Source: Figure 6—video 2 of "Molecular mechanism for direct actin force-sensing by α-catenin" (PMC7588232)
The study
The authors use purified proteins, with no cells, to ask whether force on actin filaments changes how the actin-binding domains (ABDs) of the adhesion proteins vinculin and αE-catenin bind them. Plus-end-directed myosin V and minus-end-directed myosin VI are fixed at random on a coverslip. Without ATP the motors hold filaments in the rigor state; adding ATP activates them, so they can pull in opposite directions.

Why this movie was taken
It tests a chimera, Vinc ABD-NCSwap, with the helical bundle of the human vinculin ABD and both flexible ends (N- and C-terminal) of the human αE-catenin ABD. Two-colour TIRF: left, rhodamine-labelled actin; right, the Halo-tagged chimera labelled with JF-646, at 2 µM in solution. Top row, no ATP; bottom row, 100 µM ATP. The two conditions were recorded one after the other in the same chamber. Images were taken every 2 s; the first 100 s are shown, with a printed clock. Scale bar 20 µm.

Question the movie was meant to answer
How does the chimera's signal relate to the actin filaments without and with ATP, and does it differ between the two conditions?

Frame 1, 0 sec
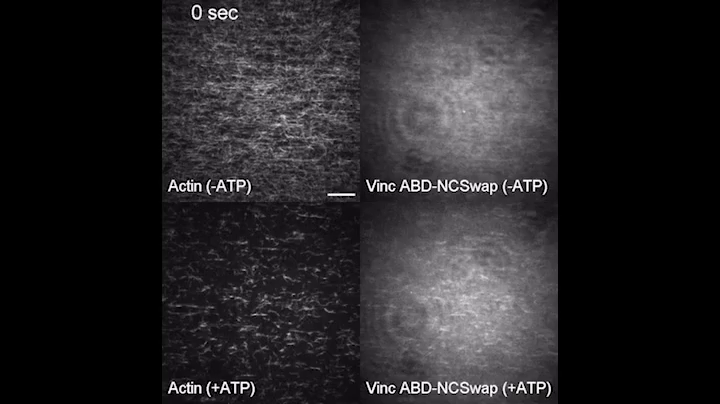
Two sets of immobilised motors hold actin filaments here, with the chimeric ABD free to bind them from solution. Myosin V walks toward the filament's plus end and myosin VI toward its minus end, so when both hydrolyse ATP and grip one filament they can pull it taut, bend it or break it. Without ATP both lock in rigor and anchor filaments without active pulling. The chimera asks whether αE-catenin's flexible ends, grafted onto vinculin's helical bundle, alter how binding responds to that force.

In rigor, the motors hold a dense mat of largely parallel filaments, probably aligned by flow during loading. The chimera there looks like a haze, expected from 2 µM soluble protein, but its faint texture matches the actin mat, so some weak binding without active force is likely. With ATP, far less actin remains, as short, often curved pieces and a few long straight ones; motors have probably already sheared and released much of it. Yet the chimera shows clearer filament-like streaks, brightest in the centre, where illumination is also strongest. For the same local actin contrast, chimera contrast is about 1.5 times higher with ATP. Bundling alone would raise both signals together, so this points to more binding per filament, provided the two conditions are displayed on the same scale. One frame cannot show which filaments bear load.

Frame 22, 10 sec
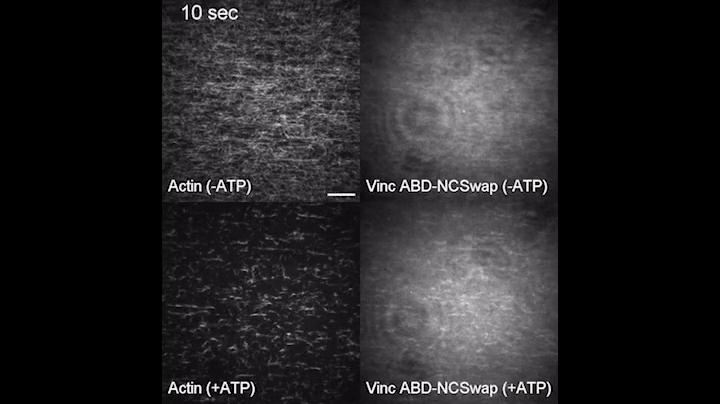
The activated motors keep working on the remaining filaments, but mostly in place. With ATP, short pieces bend, reorient and shift by small amounts, nearly all by about 1 µm or less in 10 s, and above the centre two filaments become more sharply hooked. That fits a tug-of-war in which myosin V and VI largely cancel each other's travel, but it does not prove one. Myosin V alone can glide actin in other reconstitutions (PMC11343212), yet in this study's companion recording with myosin V alone and ATP the filaments also scarcely travel, so anchoring to the surface may hold them as well. The long straight filaments at the edge persist, and actin falls by only about 6%, so the heavy loss came before this recording began. The rigor mat stays fixed, so the rearrangement needs motor cycling.

The chimera still marks filament-like streaks with ATP, and their pattern changes as the actin moves, with some central streaks fading. It therefore seems to follow the filaments rather than fixed surface spots. In rigor it remains a haze with faint streaks. The contrast has held for 10 s, but tension on individual filaments is not measured here.

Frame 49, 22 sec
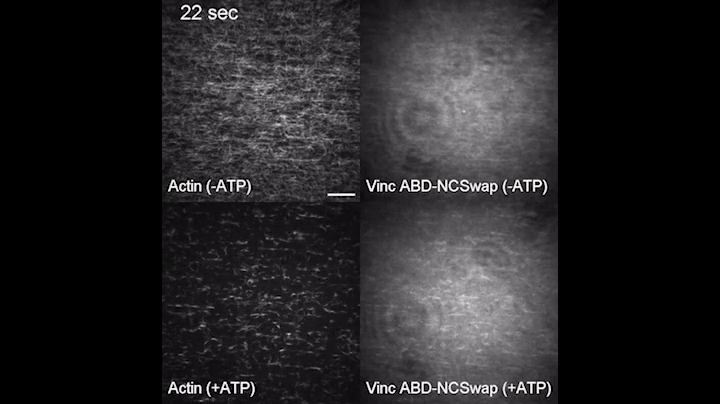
With ATP, the motors keep remodelling the actin gradually, with no sudden collapse. The strongly bent filaments above the centre change most: one, curled into a closed loop until about 18 s, opens into short, tightly curved arcs by 20–22 s with little loss of actin there, while its hooked neighbour fades and shortens. Tight curvature is what opposing motors would produce when they push a slack segment between two grip points. The opening could be release of one grip or a break, since no clear snapping event is resolved. Actin across the field has fallen by about 10% since the start. The rigor mat shows no matching loss, so fragmentation and release are likelier than bleaching alone. The long straight filaments at the edge remain in place, so they are held firmly, but straightness alone does not prove tension.

The chimera still forms streaks along the central actin with ATP, slightly softer than before in step with the thinner actin, and only faint texture on the much denser rigor mat. The difference between conditions therefore persists while filaments rearrange, which supports binding that depends on motor activity.

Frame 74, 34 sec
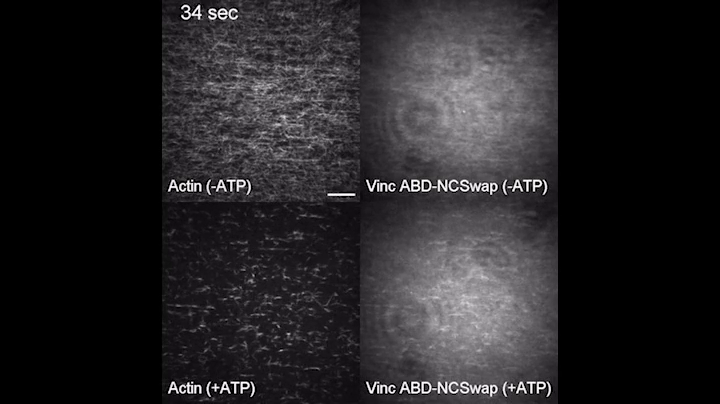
The activated motors keep bending short filaments in place, but one event is faster than the rest. To the right of centre, a filament lengthens along a diagonal at about 32 s and by 34 s forms a sharp V some 15–20 µm across. It develops within the last few seconds, probably too fast for myosin V or VI to haul that much actin along the surface. More likely, a loose stretch of a filament held elsewhere swung back within reach of the TIRF field. Some actin that disappears may therefore have lifted off rather than broken. Above the centre, the opened loop closes up again into a C-shaped curve and its hooked neighbour holds its signal, so neither is lost. The long straight filaments hold.

The chimera keeps its streaks across the central ATP-treated actin, but it does not brighten measurably along the new V, where the typical amount of binding per actin should have been just visible. If real, that mismatch would suggest that a loose, briefly visible filament binds less than the motor-held ones. The two channels may not have been captured at the same instant, though, so a fast-moving filament could be missed. The rigor mat and its faint chimera texture are unchanged.

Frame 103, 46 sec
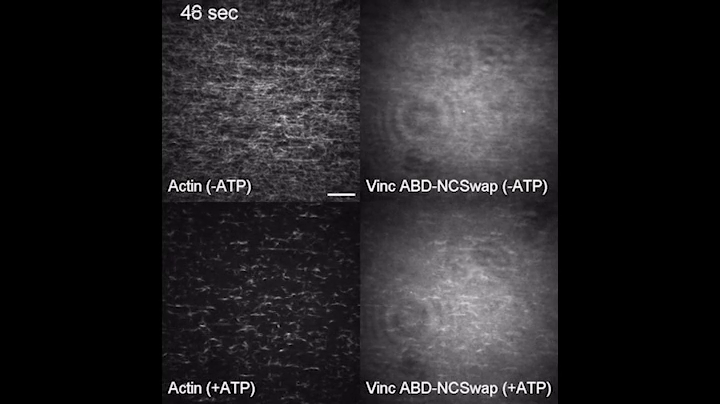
The motors keep rearranging the actin slowly, while weakly held filaments come and go quickly. The sharp V right of centre is gone by 36 s, within one 2 s interval, leaving only shorter curved pieces at its site. That is far too fast for motor transport, so a loose stretch probably swung out of the TIRF field, although snapping cannot be excluded. The long filament at the left edge changes more lastingly: a stretch next to its inner end dims abruptly at about 44 s and stays dim at 46 s, leaving the inner end and the outer part separate. It may have been cut or pulled off the surface under load. The straight filament in the upper part of the field stays put.

With ATP, the chimera still forms streaks, including a fairly crisp one at the centre that lies near short, straight actin. The long upper filament also carries a chimera streak, as strong relative to its surroundings as the central ones and much clearer than the texture at the same place in rigor. Motor-held straight filaments of different lengths are therefore marked, though their tension is unknown. The rigor mat and its faint chimera texture are unchanged.

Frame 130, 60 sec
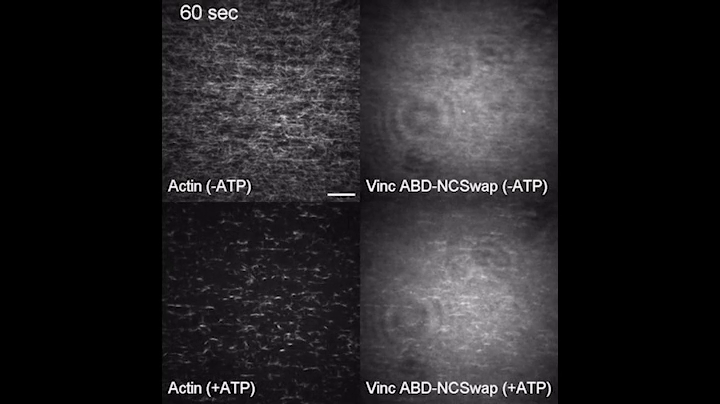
The motors have settled into slow local remodelling of the ATP-treated actin. Above the centre, short pieces curl into a small loop by about 54 s and then lose their shape, while pieces near the middle pivot with little net travel. This fits motors of opposite direction working against each other on short fragments. Right of centre, a bent piece brightens at 50–52 s where the V stood at 34 s and is gone by 54 s. Return to the same place suggests one flexible stretch, still held elsewhere, that swings in and out of the TIRF field. The gap in the long left-edge filament persists to 60 s while its inner end begins to brighten, as if actin were gathering or overlapping there. That fits a filament that has parted, with slack actin drawn toward the held end, but the break itself is not resolved.

With ATP, the chimera's central streaks keep about the same contrast as at 46 s, so binding looks steady while the filaments shift. The rigor mat still shows only faint chimera texture despite far more actin, so the difference has lasted a minute, without showing which filaments carry load.

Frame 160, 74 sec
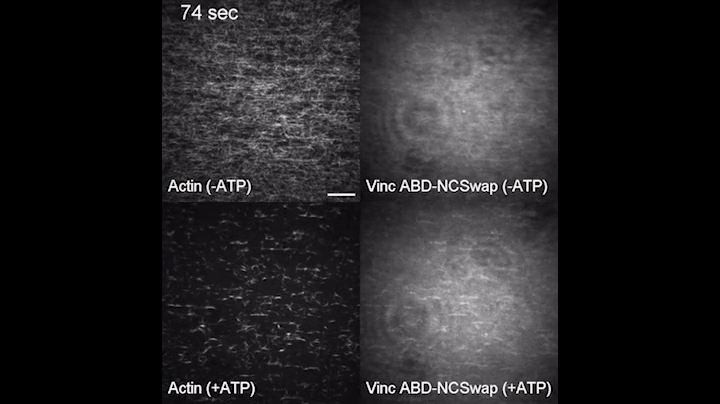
The motors keep working the surviving fragments in place with ATP, now close to a steady state: short pieces pivot, bend and shift slightly, with little further loss of actin. Right of centre, two short pieces form a small cross from about 60 to 70 s, and by about 72 s one arm has mostly gone, as expected if motors swivel a fragment or it partly detaches. The flexible stretch farther right shows again at 66–68 s and then fades, its third appearance at that site, so it is probably tethered rather than a new filament each time. The long upper filament persists. The left-edge filament keeps its gap, and its inner end stays brighter than before 60 s.

The chimera's streaks at 74 s have about the same contrast as at 46 and 60 s, so no unbinding is evident. Two of the clearest streaks overlie short, straight actin pieces near the middle, and the long upper filament carries one as well. A curved piece below the centre is faintly marked too, so straightness does not seem to be required. Straight, steady filaments are also simply the easiest to see against the haze. The rigor mat and its faint chimera texture are unchanged.

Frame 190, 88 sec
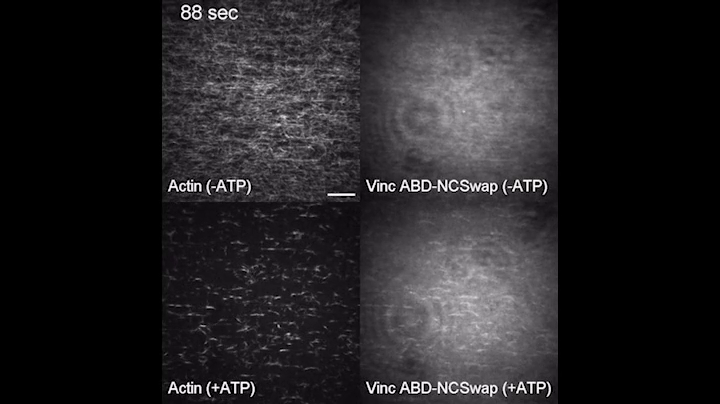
The motors keep the fragments in their slow tug-of-war, and the long left-edge filament now looks parted, apart from brief returns. Faint actin bridges its gap at 82 and 86 s but is gone by 88 s, within one 2 s interval, while its inner end grows to about twice its early brightness. A loose stretch that swings in and out of the TIRF field would explain the brief bridging; actin gathered by motors at the held end would explain the brightening, though overlap with another filament is possible. The straight upper filament holds, and the short pieces above the centre pivot and rearrange with little net loss.

The chimera signal roughly doubles on that bright inner end as the actin there doubles, so binding follows the local amount of actin. It also keeps clear central streaks. Below the centre a straight piece and a curved neighbour are both marked, and both streaks were already present at 74 s; the curved actin itself becomes clearer by 84–88 s. A bent filament can still bear load between motors, so this neither requires nor excludes a preference for tension. The rigor mat and its faint chimera texture are unchanged.

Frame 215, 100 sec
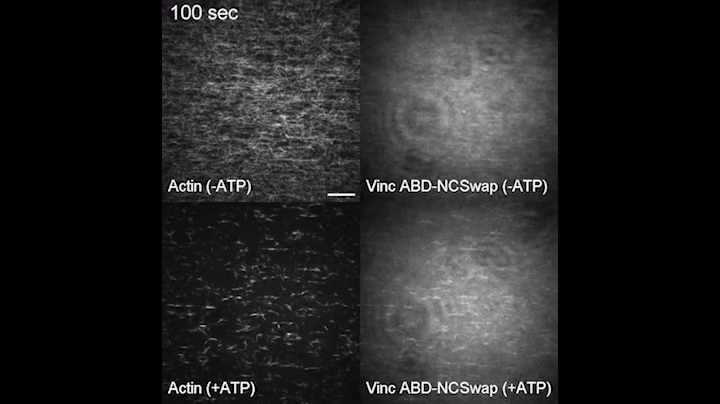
The motors end the recording still deforming actin in place. With ATP, short pieces keep bending and pivoting without much net travel, and actin is nearly steady, about 23% below its level at 0 s; rigor actin fell by only about 1%, so bleaching explains little of this loss unless exposure differed. A long, thin filament low in the field has kept its two bright ends throughout, and the fainter stretch between them is visible again at 94–100 s. Just below the centre, a straight piece extends briefly at about 94 s and is shorter again by 96 s. Both fit loosely held actin moving in and out of the TIRF field. The left-edge filament still has its gap and a bright inner end at 100 s, so that change has lasted.

The chimera still marks the straight and curved pieces below the centre, with little change since 88 s, and other streaks persist over the ATP-treated actin. The far denser rigor mat still shows only haze and faint texture. For the same actin contrast, the chimera signal remains about 1.5 times higher with ATP, as it was at the start. This is consistent with force-enhanced binding, though the movie measures neither tension nor affinity directly and cannot by itself exclude other effects of ATP.

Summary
Immobilised myosin V and VI walk toward opposite filament ends, so when both grip one filament they can load, bend or break it. Without ATP they hold a dense, nearly static actin mat in rigor throughout. With ATP the mat is already reduced to sparse short pieces and a few long filaments at 0 s, so most actin was probably lost before recording. Actin then falls by a further 23% or so over 100 s, fastest in the first 20 s, against about 1% in rigor. Fragments mainly pivot and bend in place, usually by about 1 µm or less in 10 s. Some loosely held actin changes faster: a sharp V appears by 34 s, is gone by 36 s, and parts of it return at 50–52 and 66–68 s. The long left-edge filament loses a stretch at about 44 s; apart from brief bridging the gap remains, and its inner end about doubles in brightness by 100 s. The chimera gives haze with faint, actin-matched texture on the rigor mat, and distinct filament-like streaks with ATP from 0 to 100 s.

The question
In both conditions the chimera signal follows the actin pattern, but for the same local actin contrast it is about 1.5 times higher with ATP, and this ratio holds from 0 to 100 s. So weak binding probably occurs in rigor, although a little actin signal leaking into the chimera channel is possible, and binding per filament appears stronger with motors active. Bundling alone would raise both signals together. By the same estimate the companion movies give about 2.5-fold for αE-catenin's ABD, about 1.1 for the chimera lacking its C-terminal end, about 1.0 for αE-catenin's ABD lacking that end, and no increase for vinculin's ABD. The flexible ends therefore appear to transfer force-activated binding, with the C-terminal one needed; other work also assigns αE-catenin's force-activated binding to this extension (PMC10462062). Limits remain: one movie per construct, unknown display scaling between conditions, soluble background, and no measured tension. ATP itself is not separated from force here.

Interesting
1. Chimera binding need not follow all actin equally. It doubles where actin doubles at the left filament's end and marks both straight and curved pieces, yet it does not brighten on the V at 34 s. Unloaded, loose actin may bind less, but the two channels may not be simultaneous. Confidence is low. Simultaneous two-colour imaging of filaments at known force in an optical trap would test it.

2. The chimera-to-actin ratio is steady for 100 s while actin thins and rearranges, so binding has probably already reached a balance with motor activity before recording. Confidence is moderate. Imaging through ATP addition, then ATP washout, would show how fast binding switches on and off.

3. Lack of travel is weak evidence for cancelled motor pulls: in the companion movie with myosin V alone and ATP, filaments also stay put, and they reshape less than here. Opposed motors may mainly add deformation and breakage, as reported in a similar dual-motor system (PMC11343212). The recurring V shows that lift-off also contributes to apparent loss. Confidence is moderate. Varying motor ratio and density, with TIRF and epifluorescence together, would separate anchoring, severing and lift-off.

